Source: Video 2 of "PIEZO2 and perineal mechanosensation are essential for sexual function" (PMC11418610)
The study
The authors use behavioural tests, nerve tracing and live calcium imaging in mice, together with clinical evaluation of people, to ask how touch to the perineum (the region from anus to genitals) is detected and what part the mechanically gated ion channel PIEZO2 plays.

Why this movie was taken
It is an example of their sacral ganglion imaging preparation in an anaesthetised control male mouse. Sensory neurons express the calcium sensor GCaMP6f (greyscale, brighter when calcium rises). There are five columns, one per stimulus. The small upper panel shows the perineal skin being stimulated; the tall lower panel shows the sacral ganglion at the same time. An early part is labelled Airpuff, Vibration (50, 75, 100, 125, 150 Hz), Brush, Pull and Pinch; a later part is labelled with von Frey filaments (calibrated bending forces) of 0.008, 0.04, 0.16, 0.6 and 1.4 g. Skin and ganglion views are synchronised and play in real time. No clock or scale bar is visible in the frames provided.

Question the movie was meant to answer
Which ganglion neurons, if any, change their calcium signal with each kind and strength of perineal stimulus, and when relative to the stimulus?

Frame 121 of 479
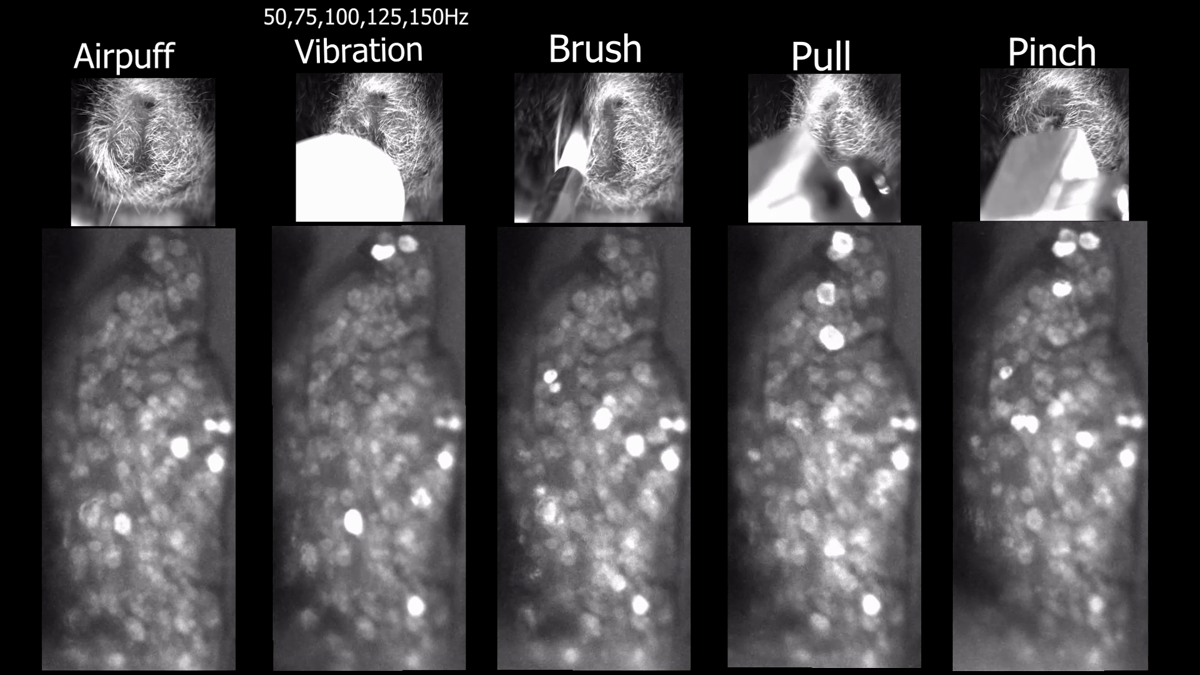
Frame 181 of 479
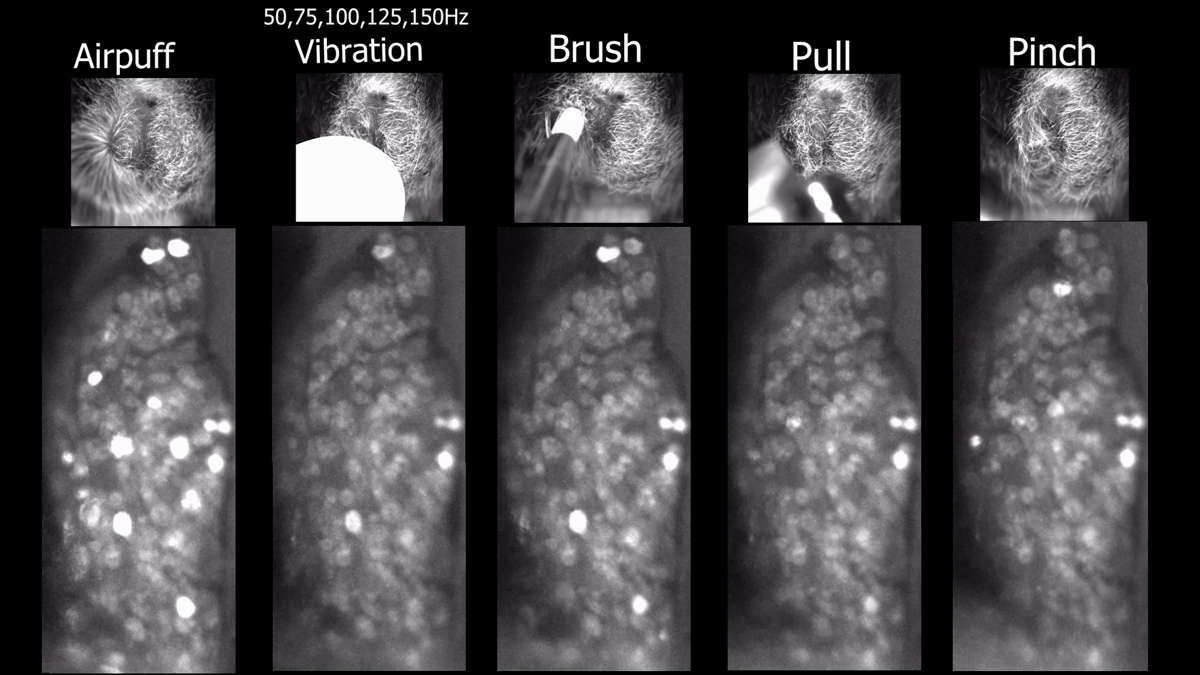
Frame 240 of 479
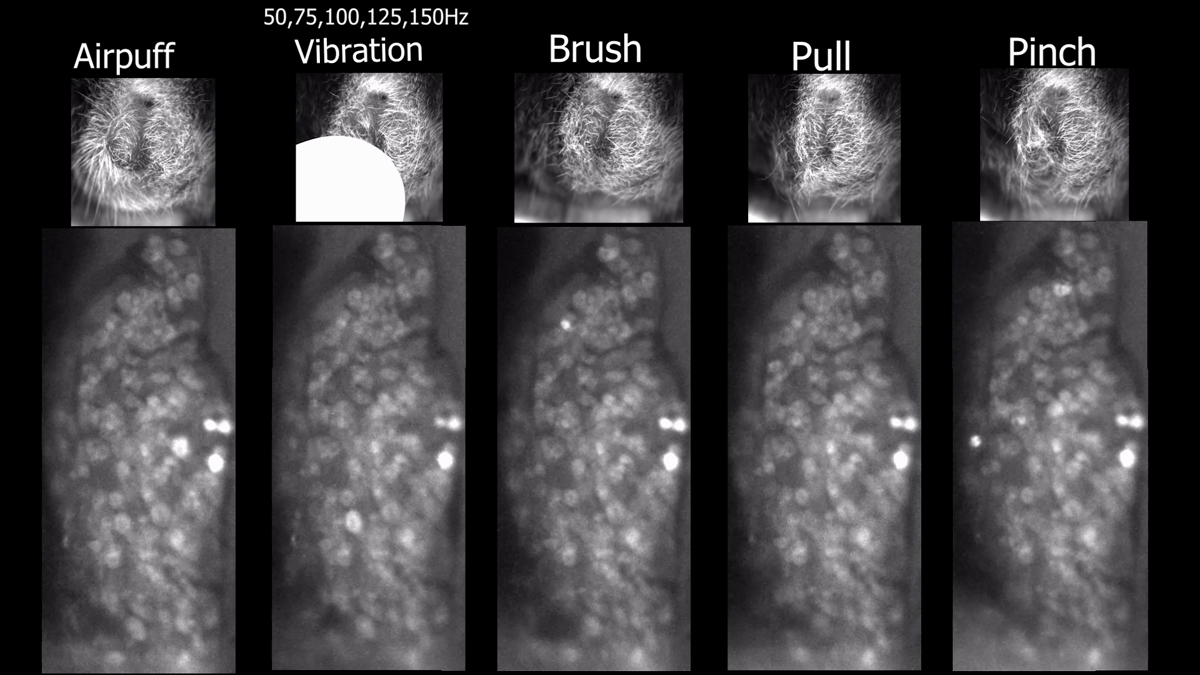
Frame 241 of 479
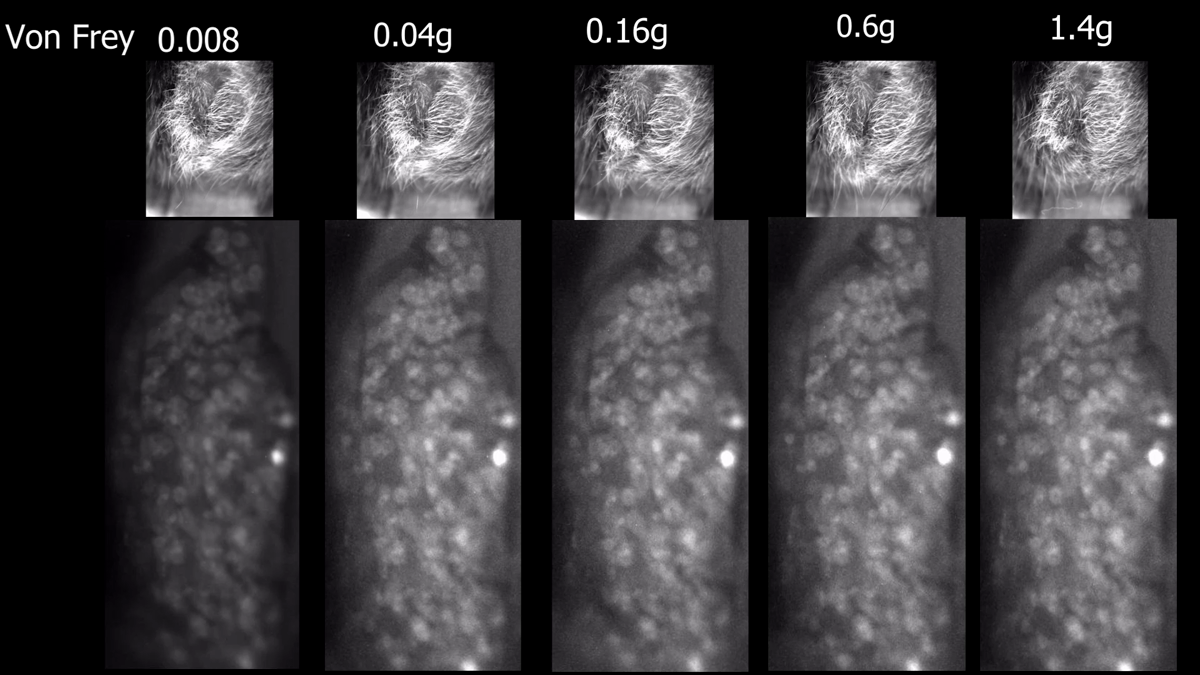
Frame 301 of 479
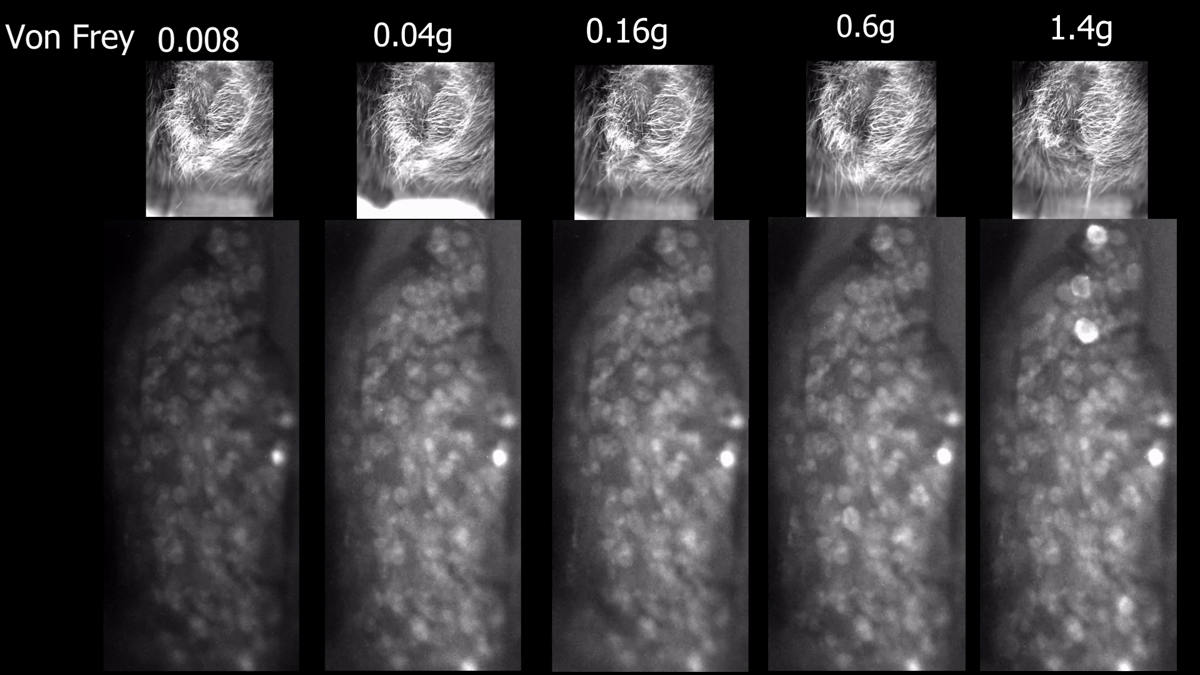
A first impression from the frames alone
The same force-preferring neuron stays lit long after pinch but goes dark soon after a saturating 1.4 g response. Seen: the upper soma still glowing after the forceps leave (about 145; visible 151-240, slowly dimming) lies at the position of the ring-like cell that fires under pull and 1.4 g. Under 1.4 g it reaches the display ceiling at 409-410, is a dim ring by 424 and dark by 438. After pull it also fades much faster than after pinch. Inference: slow calcium clearance as a fixed property of the cell does not easily explain both decays. Pinch may therefore leave ongoing firing (afterdischarge, lasting skin deformation or early sensitisation). Established: some nociceptors and high-threshold mechanoreceptors fire on after noxious pressure. Caveat: the display saturates, so the pinch calcium load may have been much larger.

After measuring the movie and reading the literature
A neighbour, not the same neuron, stays lit
The neuron that stays bright after a pinch is a small neighbour of the force-preferring cell rather than the same cell, and it shows repeated small calcium jumps after release that are too small, on their own, to explain why it stays so bright.

No spikes, unsaturated traces, repeat pinch or second animal are available, and one test went against the simplest firing account. With that said first, the biology is as follows.

The claim was that one force-preferring neuron stays lit long after pinch but darkens soon after 1.4 g. The glow is real; the identity is wrong. After alignment of all ten columns, the ring-like cell lies at x about 1052 and the lingering cell at about 1062, against at most 0.4 px residual motion. The pinch trial resolves both: the small cell lights first, the ring joins and merges with it, then the ring fades with the forceps still on. By release at 143-145 the ring is within 8 grey levels of baseline. Its contrast between stimuli disappears.

The small neighbour does stay bright. It is still near the ceiling at release and about half that height some 15 s later. In pull the same cell halves in about 3-4 movie frames. After pinch it shows nine discrete rises after frame 185, about one per second, against noise of 0.9, with no matching shift, focus or brightness change and no detectable lock to breathing, though only about four breaths are available. Across the pinch panel, three spots show three or more late rises and none did in baseline.

These rises are probably post-release activity, which is inference. They do not by themselves explain the glow. Between rises the cell still falls with a half-time near 15 frames, and rises of that size with pull kinetics would hold only about 8 grey levels, not the 56-110 seen. Slow recovery from a large calcium load, with sparse firing on top, is therefore the better guess; unresolved faster firing remains possible. The display ceiling hides the load.

Lingering is not special to pinch: some cells remain raised after air puff, vibration and brush. The only other movie is behaviour.

The paper plots pinch rows coloured to the panel edge in Fig. 2 and Fig. S6C, and one stepped trace in Fig. S4A, without discussing release in the passages read. Overlapping ROIs were excluded, so this pair may not have been analysed. Mechanical discharge outlasting the stimulus is known in mouse nociceptors (PMC4565551), and afterdischarge is treated as established (PMC3545910). What is left is one cell, in one trial, in one mouse. Raw traces and repeated pinches with nerve recording would settle it.

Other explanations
1. Same ring cell with lasting activation (first reader): excluded by position, by resolved frames 64 and 84-102, and by decay before release (about 2%).
2. Slow clearance alone: explains the envelope and the slow fall between rises, but not nine discrete rises. Slow clearance as a major component is likely.
3. Motion, focus or compression artefact: quiet discs have frame-difference SD about 0.8 against 6.1; about 4%.
4. Breathing or residual skin strain: skin jerks about every 2.1 s, rises about every 0.96 s. Phase test of 9 rises gives one-per-breath resultant 0.17 and two-per-breath 0.24, p 0.61: no evidence of locking, but only about four breaths, so weak coupling is not excluded. Slow skin settling after release until about frame 175 could still drive receptors.
5. Sensitisation: no post-pinch test stimulus and unknown trial order; cannot tell.
6. Ordinary lingering in many cell types: cells also linger after air puff, vibration and brush, which lowers the weight of any pinch-specific account.

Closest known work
Nearest: PMC4565551 (opened by find): mechanically evoked discharge in mouse skin nociceptors with compressed ganglia sometimes outlasted the von Frey stimulus. Same: firing beyond a mechanical stimulus. Differs: electrical recording, hindlimb, von Frey.
PMC3545910 (opened by find): treats enhanced afterdischarges as a known form of mechanical sensitisation, citing earlier work.
PMC6625980 (opened by find): 138 of 177 formalin-activated DRG neurons had prolonged calcium elevation; chemical stimulus.
PMC5106201 (opened by find): pinch with GCaMP in DRG; passages returned do not discuss post-release activity.
PMC2681449, PMC12863872, PMC3404965 (opened by find): no matching statement.
Left as new: only the tissue (sacral, perineal) and discrete post-pinch calcium rises within a slow tail in one cell.

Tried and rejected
Ring and lingering cell as one soma. Drift as the cause of the offset. Ring light as the small cell's pull response: rejected at frame 141 (pattern fit small 61, ring 11), not at 123 where ring light dominates. Motion, focus and brightness artefact for the rises. Breathing lock: no support, few breaths. My first reading, afterdischarge as the main cause at 75%, was lowered after the between-rise decay and steady-state estimate went against it. First census missed the known cell; a second detector finds it (8 of the 9 rises) and finds none in pinch baseline. Late rises in other columns are not comparable, since stimuli continue there into the late window.

